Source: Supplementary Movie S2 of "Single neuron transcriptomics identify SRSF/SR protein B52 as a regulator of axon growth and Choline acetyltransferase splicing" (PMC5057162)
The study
The authors compare the transcripts of two sibling interneurons removed from living Drosophila embryos, pick out the RNA splicing factor B52, and test what it does in the developing nervous system by lowering or raising its function.

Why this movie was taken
It is the control (elav-GAL4 alone, B52 function not altered) for recordings of body movements before larval hatching. One late embryo is filmed in transmitted light on an inverted microscope at 100x magnification; there is no fluorescent marker and grey levels only show how much light passes. Embryos were bleached, glued to a coverslip, covered with oil and kept in the dark at 20 °C. Recording began after the tracheal tubes had filled with air. The supplement says one frame every 5 s over 2 h; the file has only about 377 distinct frames, so the real time per frame is unsure. Single panel; no clock or scale bar is visible in the first and last frames.

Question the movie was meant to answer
What body movements does a control embryo make in this period, how long do they last, and do they involve one side or both?

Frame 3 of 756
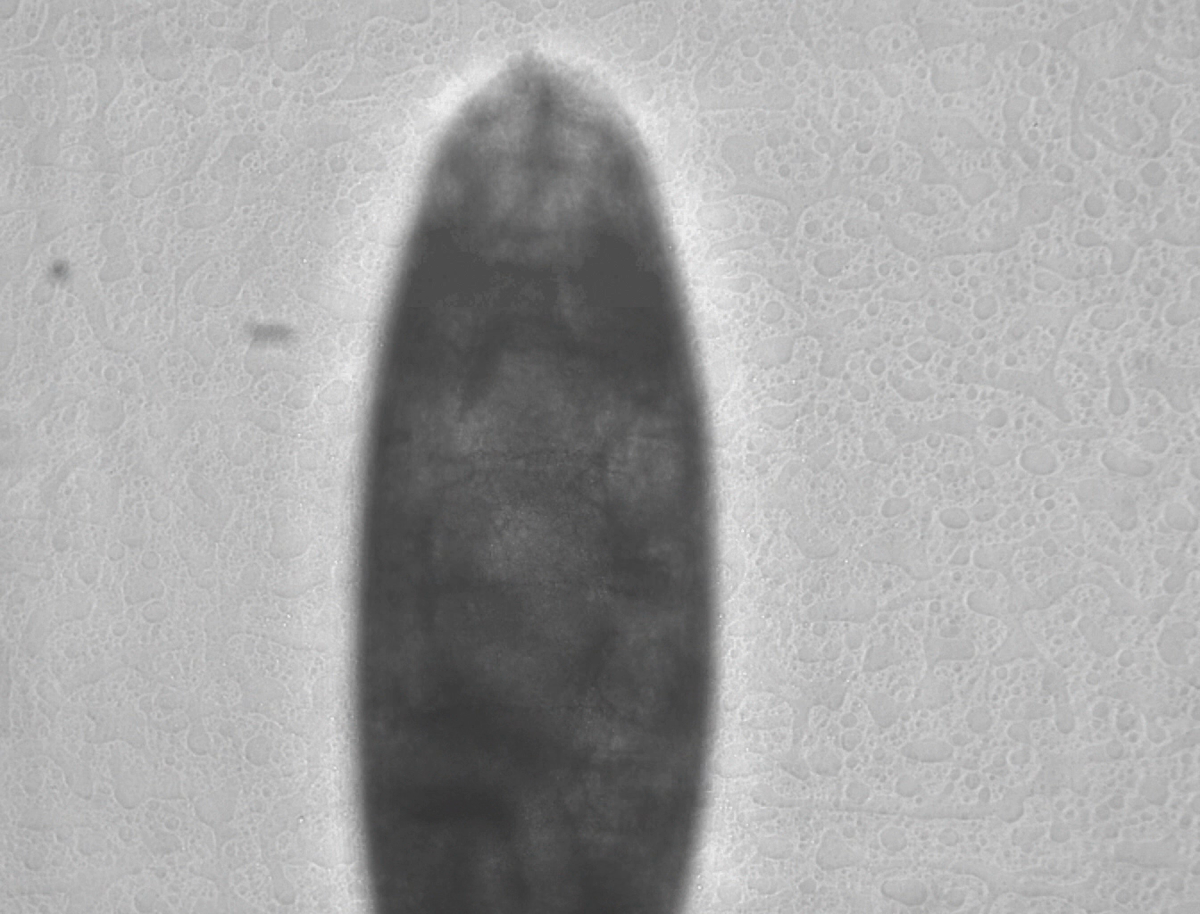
This is a late Drosophila embryo, essentially a finished larva folded into its eggshell and held within the vitelline membrane, which sets the smooth outline. The tapered end with a small nub is probably the anterior pole with its micropyle, and the dark midline streak behind it may be the developing mouthparts. Contrast comes only from light lost in tissue: the dense patches deeper in the trunk are probably gut with remaining yolk, and the fine dark lines crossing the mid-body could be air-filled tracheal branches or cuticle at segment borders.

Each segment carries left and right sets of body-wall muscles, driven by motor neurons in the ventral nerve cord. From other work, the first twitches arise in muscle without neural drive; later, interneuron circuits bind them into bilateral waves that travel from segment to segment, in bouts separated by rest. Filming starts after tracheal filling, when that network should be working, so movement can serve as a readout of circuit wiring. Here B52 is unaltered, giving the baseline for duration and left-right coordination.

At present the body fills the shell and its sides look roughly matched, with no obvious one-sided bend. A single frame cannot tell rest from movement.

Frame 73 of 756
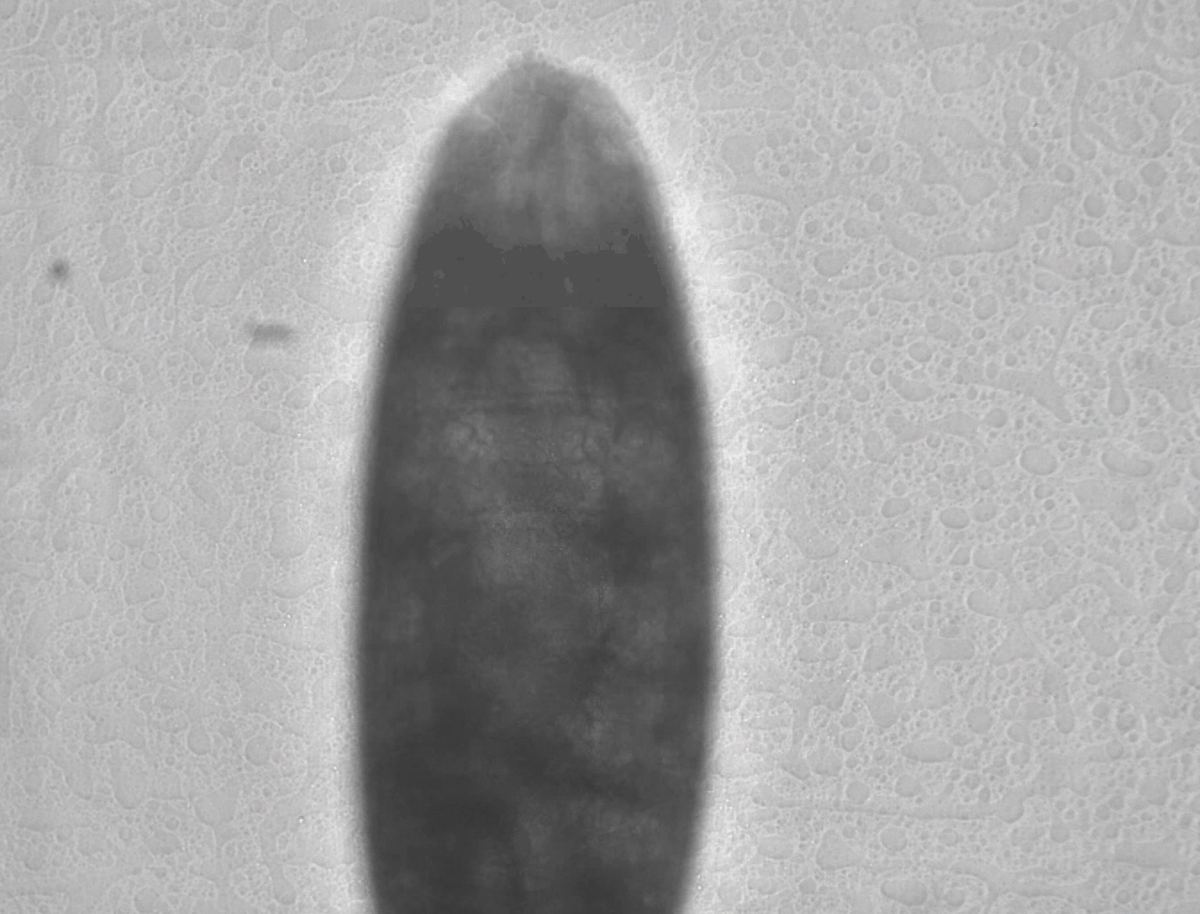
The larva alternates rest with short separate movements, and one of them runs along the body as a wave. Three early movements mainly shift or tilt the head and last only a recorded frame or two. Midway, the rear trunk pulls inward and leaves pale gaps along both rear flanks; one recorded step later the mid-trunk is disturbed, and after another step the front trunk is folded. Rear-to-front order with both flanks involved fits a forward peristaltic wave, in which left and right muscles of each segment contract together (PMC3616270). The gaps are unequal, so slight roll or asymmetric drive remains possible.

The larva then rests, and several parallel lines stay across the trunk behind the head. Because they persist while it is still, they are probably segment borders or denticle belts brought into focus by the new pose, rather than creases of active compression.

Now a new movement starts at the head: the midline streak, probably the mouthparts, blurs and leans, and pale tissue spreads at both shoulders. The head has probably drawn back or rolled. The uncertain frame time leaves durations unmeasured.

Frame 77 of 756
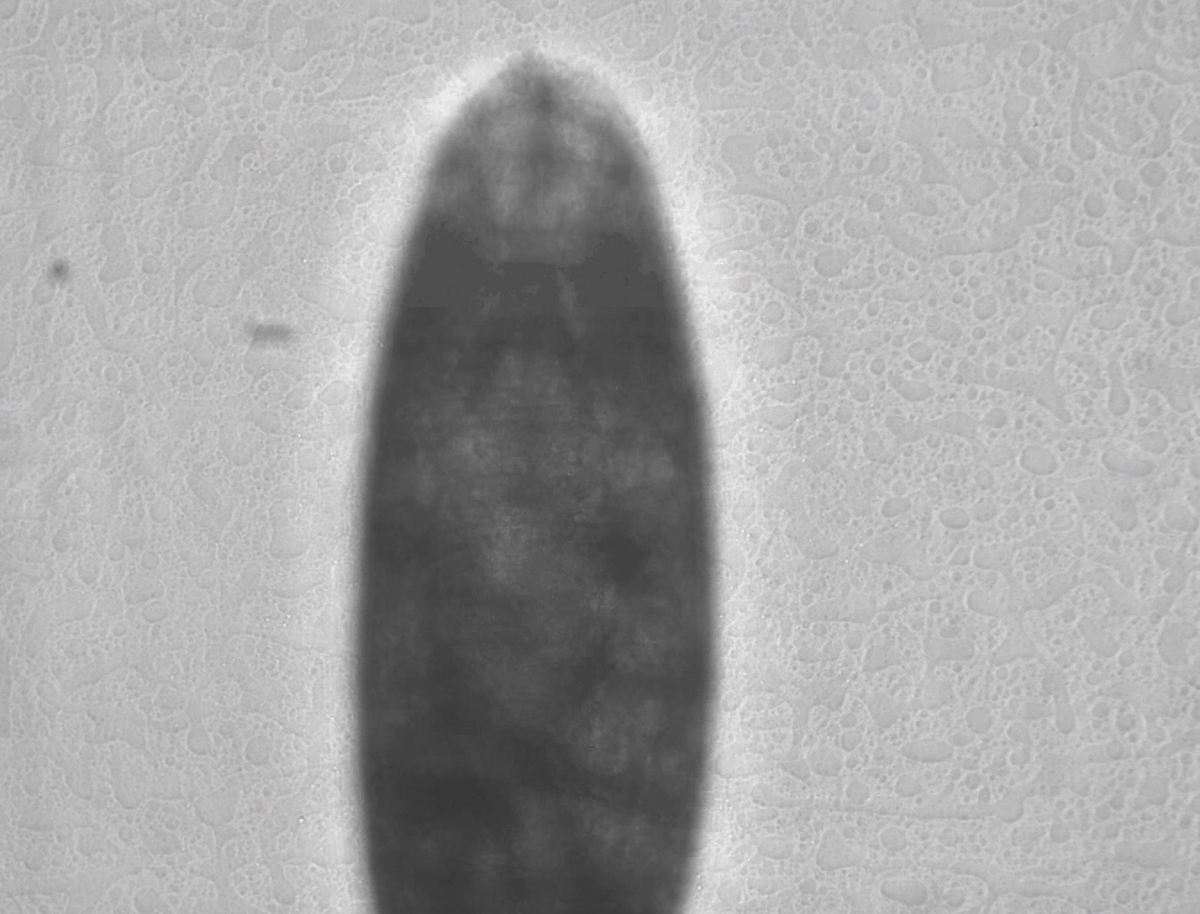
The head movement becomes a short, strong contraction and then relaxes. In a single recorded frame the larva's front end pulls back, the pointed tip turns blunt, and the trunk widens by about 3%, with both flanks bulging. By the next recorded frame tip and flanks have returned. A fluid-filled body with nearly constant volume must widen as it shortens, so longitudinal muscles on both sides probably contracted together, and internal pressure re-extended the body once they relaxed. The matched flanks and paired pale areas beside the re-centred head streak support bilateral action more than a one-sided bend.

Unlike the earlier rear-to-front wave, this shortening affects the whole visible trunk in the same frame. Either many segments contract nearly together, or a wave passed too fast to be caught. The widening shows that the vitelline membrane yields a little; at the tip, the body may instead have pulled away from it and left a nearly clear cap.

The cross-midline lines behind the head fade afterwards. They were already present during the preceding rest, so a changed pose or focus explains this better than cuticle folds opening. One dense patch off the midline, probably gut, does not by itself show one-sided activity.

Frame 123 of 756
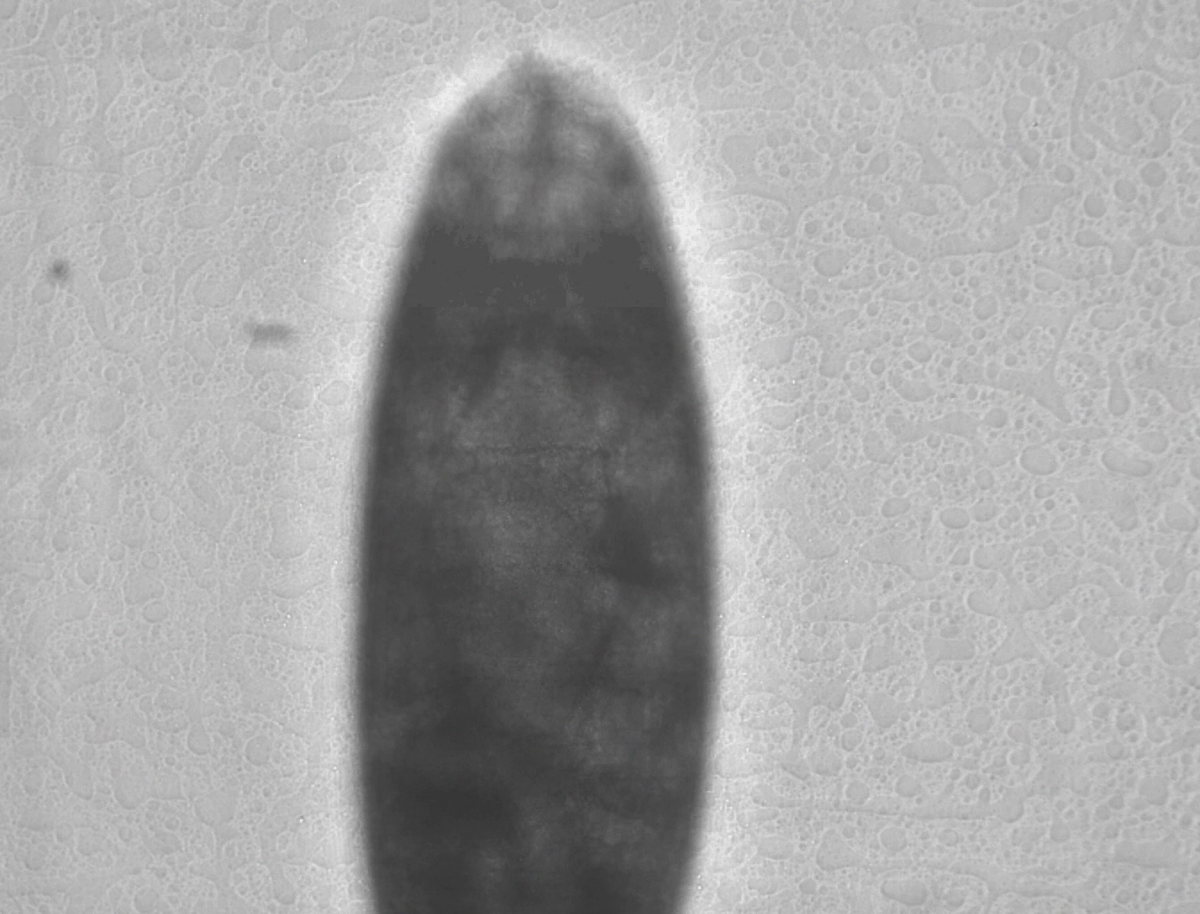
After the strong contraction, the larva goes nearly quiet, and one weaker movement then interrupts the pause. For the first half of the interval, trunk and head keep their pattern apart from small shifts, so the muscles are probably close to rest. Then the trunk's fine texture briefly blurs and its pale patches rearrange, while the tip stays pointed and the flanks do not bulge. The blur could be motion during the exposure or the body wall leaving the focal plane, so a small roll or lift is as plausible as a contraction.

The larva does not return exactly to its earlier pose: a thin line now crosses the midline of the front trunk, and the dense off-midline patch, probably gut, has a new shape. Both persist while the body is otherwise still. The line is probably a cuticle fold or segment border brought into focus; spanning both sides, it gives no sign of one-sided action, but does not prove bilateral contraction. The episode fits activity in bouts separated by rest, with strength varying between movements.

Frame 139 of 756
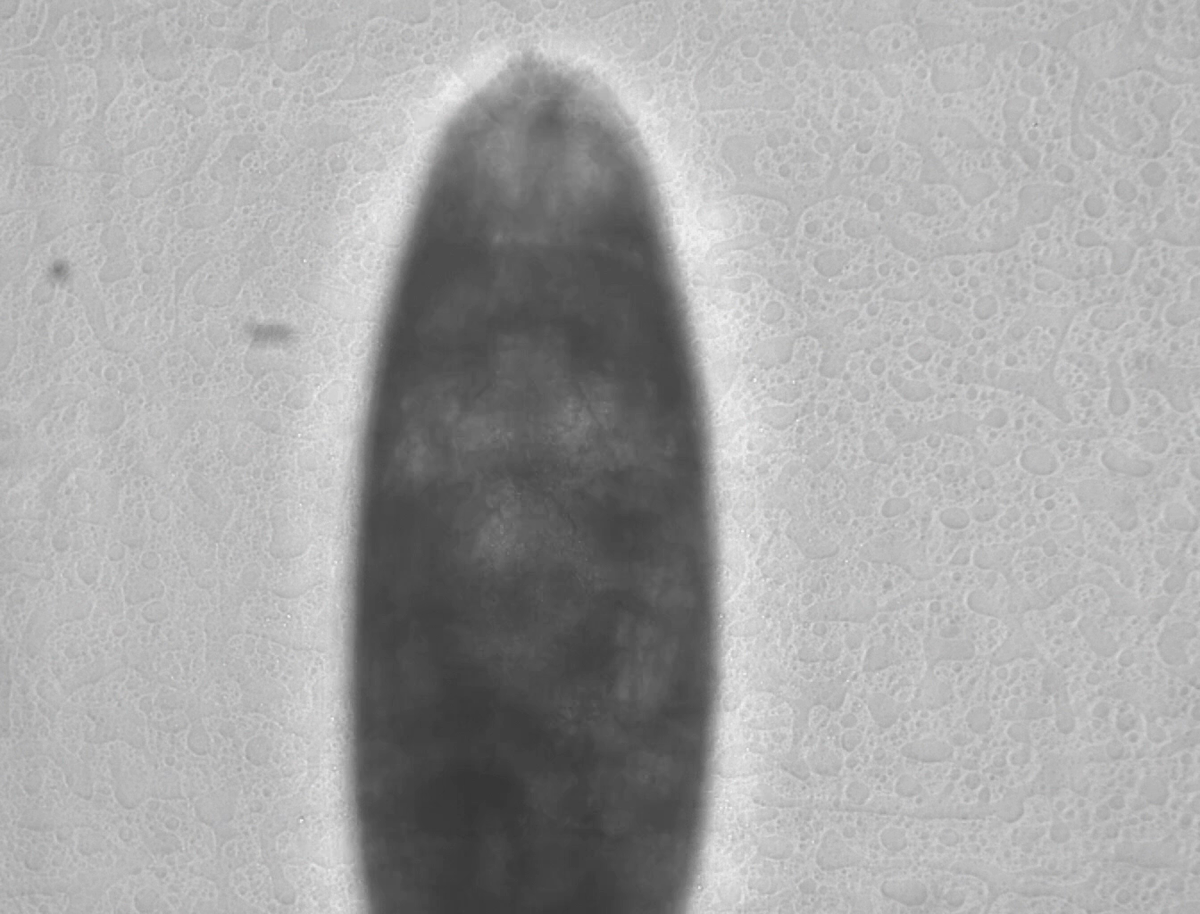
The larva makes two brief movements separated by a pause, so this stretch extends the bout-and-rest pattern. The first blurs the trunk's fine texture and widens the trunk on both sides almost as much as the earlier strong shortening did, yet the tip hardly recedes. The body then settles into a slightly new pose and holds it almost unchanged for most of the interval, with muscles probably near rest. The second is under way now: the long head streak shrinks to a dark spot near the tip, the shoulders look paler on both sides, the transverse trunk line is lost, and the tip recedes a little while the trunk widens slightly. This fits the head drawing back or tilting during another contraction, so far weaker than the earlier peak.

During the pause, fine dark branches are clear on one side, level with the transverse line. Branching suggests air-filled tracheae, so my reading of that line as a fold or segment border is now less secure. Their one-sided visibility probably reflects a small roll or focus shift, not one-sided muscle activity. The widening on both flanks favours bilateral action but does not establish it.

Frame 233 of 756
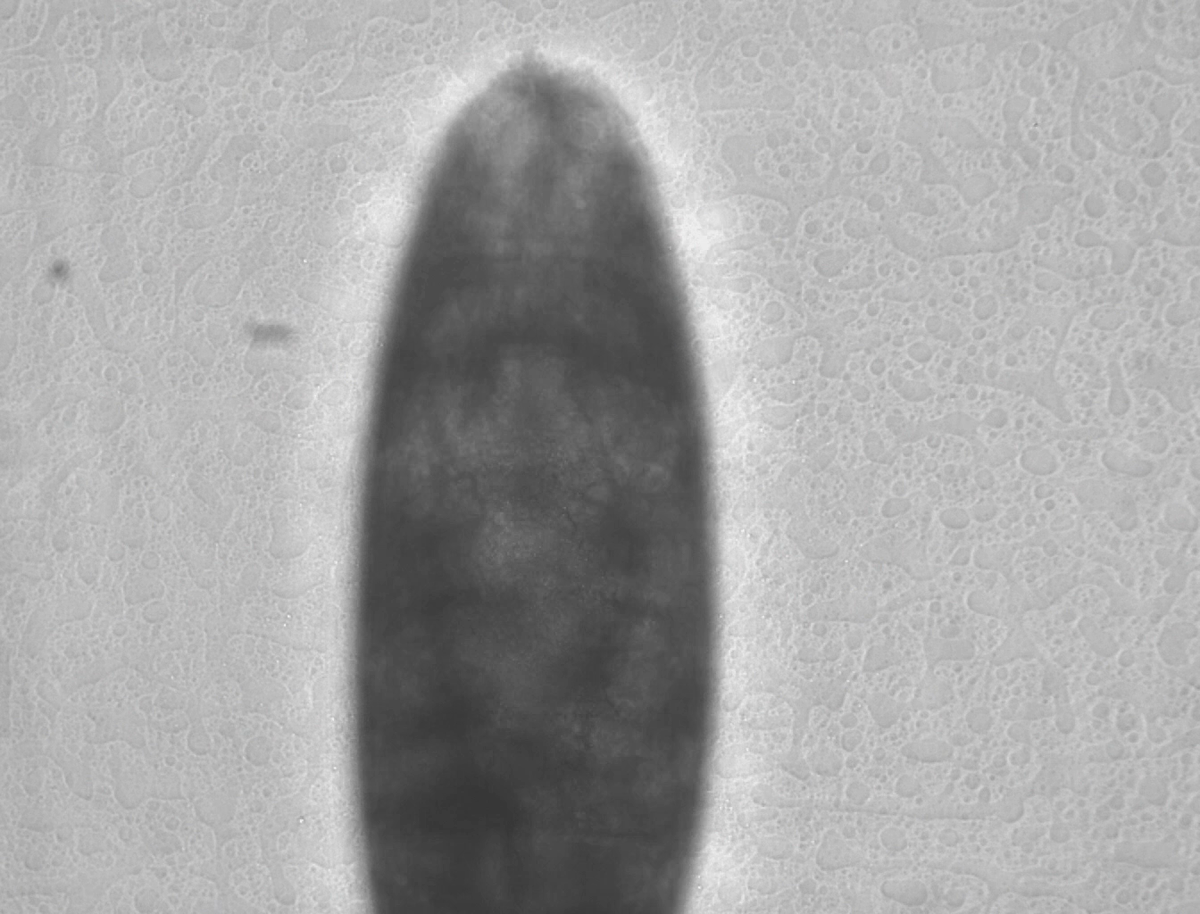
The larva finishes the head movement, then alternates stillness with brief, discrete movements, and is now moving more strongly again. At first the head turns further and both shoulders pale; within two recorded steps the head streak and transverse trunk line return, so the head re-extended or levelled. Later the head draws back briefly with both shoulders involved. In a further movement faint pale gaps appear along the rear and mid-trunk flanks and, one or two recorded steps later, along the front-trunk flanks on both sides. This resembles a weak forward wave. It changes the pattern of pale tissue and fine branches in one jump, which then holds while the larva rests, so the contents shift in steps rather than gradually.

At the latest moment the head streak blurs and leans, the sharp border behind the pale head tissue dissolves, and bright zones appear beside both shoulders. Similar head changes preceded the earlier strong shortening, so another bout has probably begun, though the tip has not blunted. The paired shoulder change favours action on both sides, with some head turning.

Fine branches now lie on both sides of the trunk midline, strengthening the tracheal reading.

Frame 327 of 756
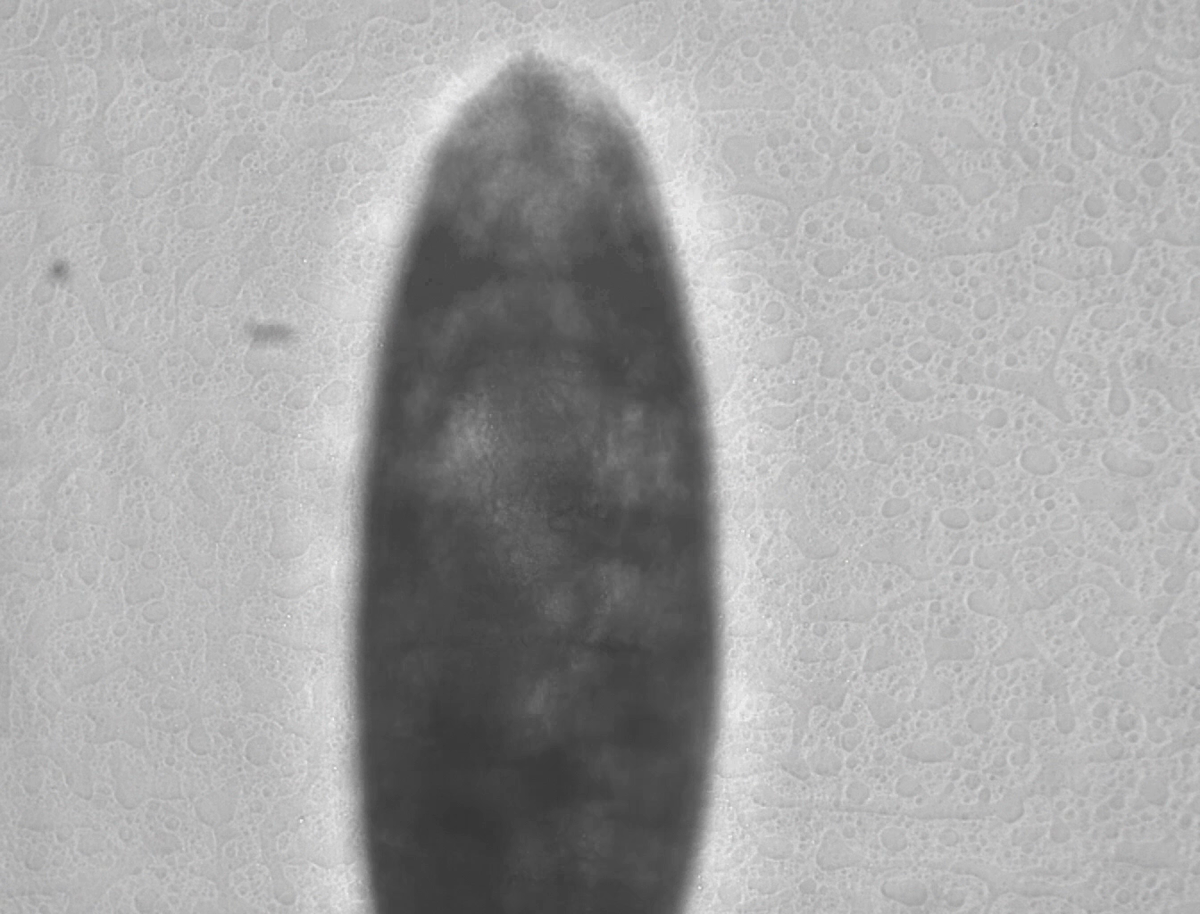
The larva goes through its longest bout so far, driven by repeated contractions that start at the rear, and then returns to rest broken by shorter movements. Clear pale gaps open along both rear flanks as the rear segments contract and narrow. In the best-sampled case they are followed one recorded step later by gaps beside the mid-trunk and one step after that beside the front trunk, with a lopsided head. This is the order of a forward peristaltic wave, and both sides take part.

The head is pulled back several times, sometimes turning or rolling to one side. After a pause, another two-sided rear contraction moves forward and ends in a strong shortening: for one recorded frame the tip blunts, recedes by about 6% of the trunk's width, and the trunk widens by about 3%. By the next frame the body has re-extended.

During the bout the trunk's central pale area gives way to two pale patches flanking a darker middle, and these outlast it. Contraction has probably displaced gut and yolk, perhaps with a slight twist or roll. At the end the larva is making another small movement, and the long head streak has not returned, suggesting that the head is still tilted.

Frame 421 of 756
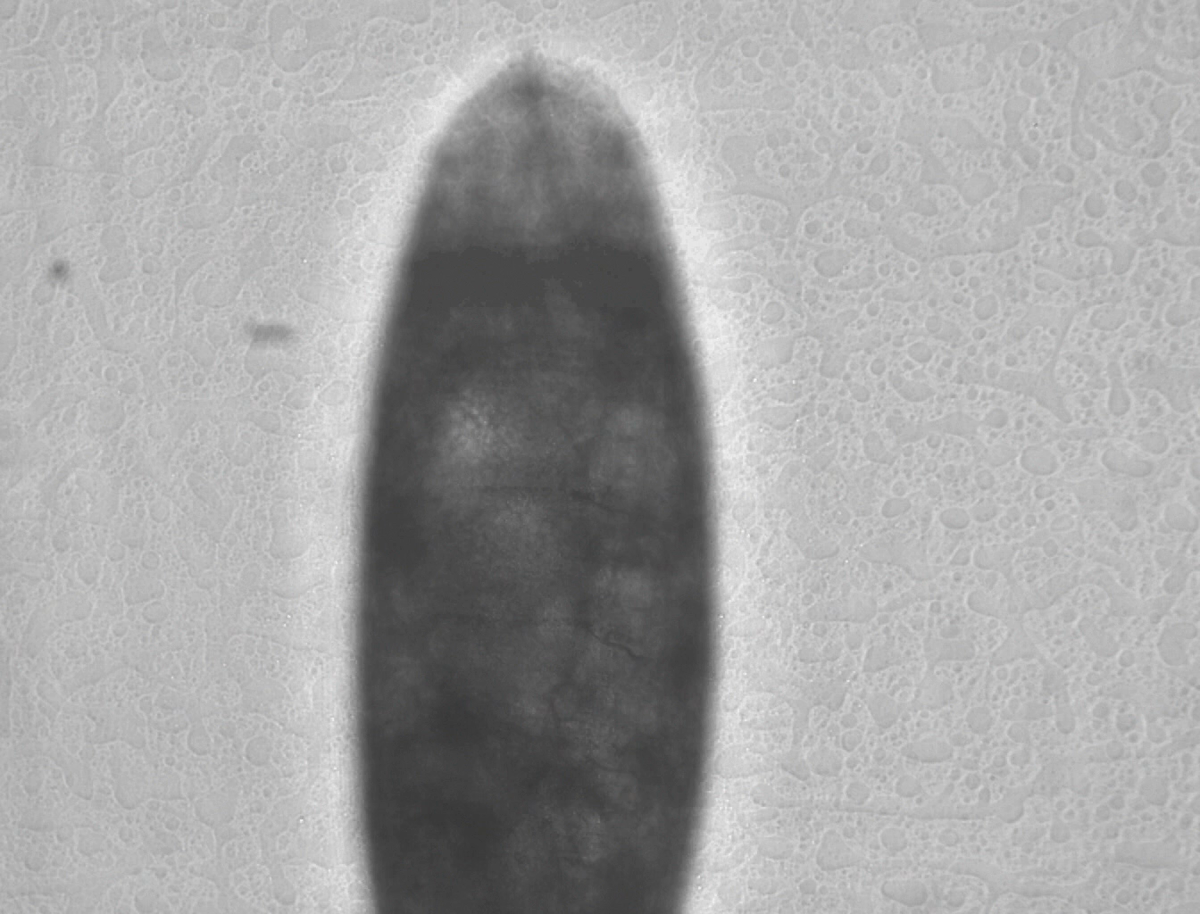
The larva makes one more strong movement, then mostly rests, interrupted by smaller adjustments. After a short quiet spell the trunk widens on both sides by about as much as in the earlier strong shortenings. The front then narrows, pale areas open at both shoulders, and the head stays slightly drawn back or tilted for several recorded frames before springing to a new pose. Longitudinal muscles on both sides probably contracted together, with head muscles holding their tension longer than the trunk; the tip blunts only slightly.

Head and trunk then hold almost the same pose, with small head shifts early on, so the muscles are probably near rest. A brief movement later sends fine transverse lines across the front trunk and slightly resets the trunk pattern. The dark band behind the head closes across the midline during these calmer phases. At the end a dark spot at the tip, with a faint midline streak behind it, suggests that the mouthparts are realigning and the tilt is easing.

The paired pale trunk patches persist, so the contents largely keep the arrangement left by the earlier bout. The band's near-symmetry gives no hint of one-sided action, but cannot prove bilateral contraction.

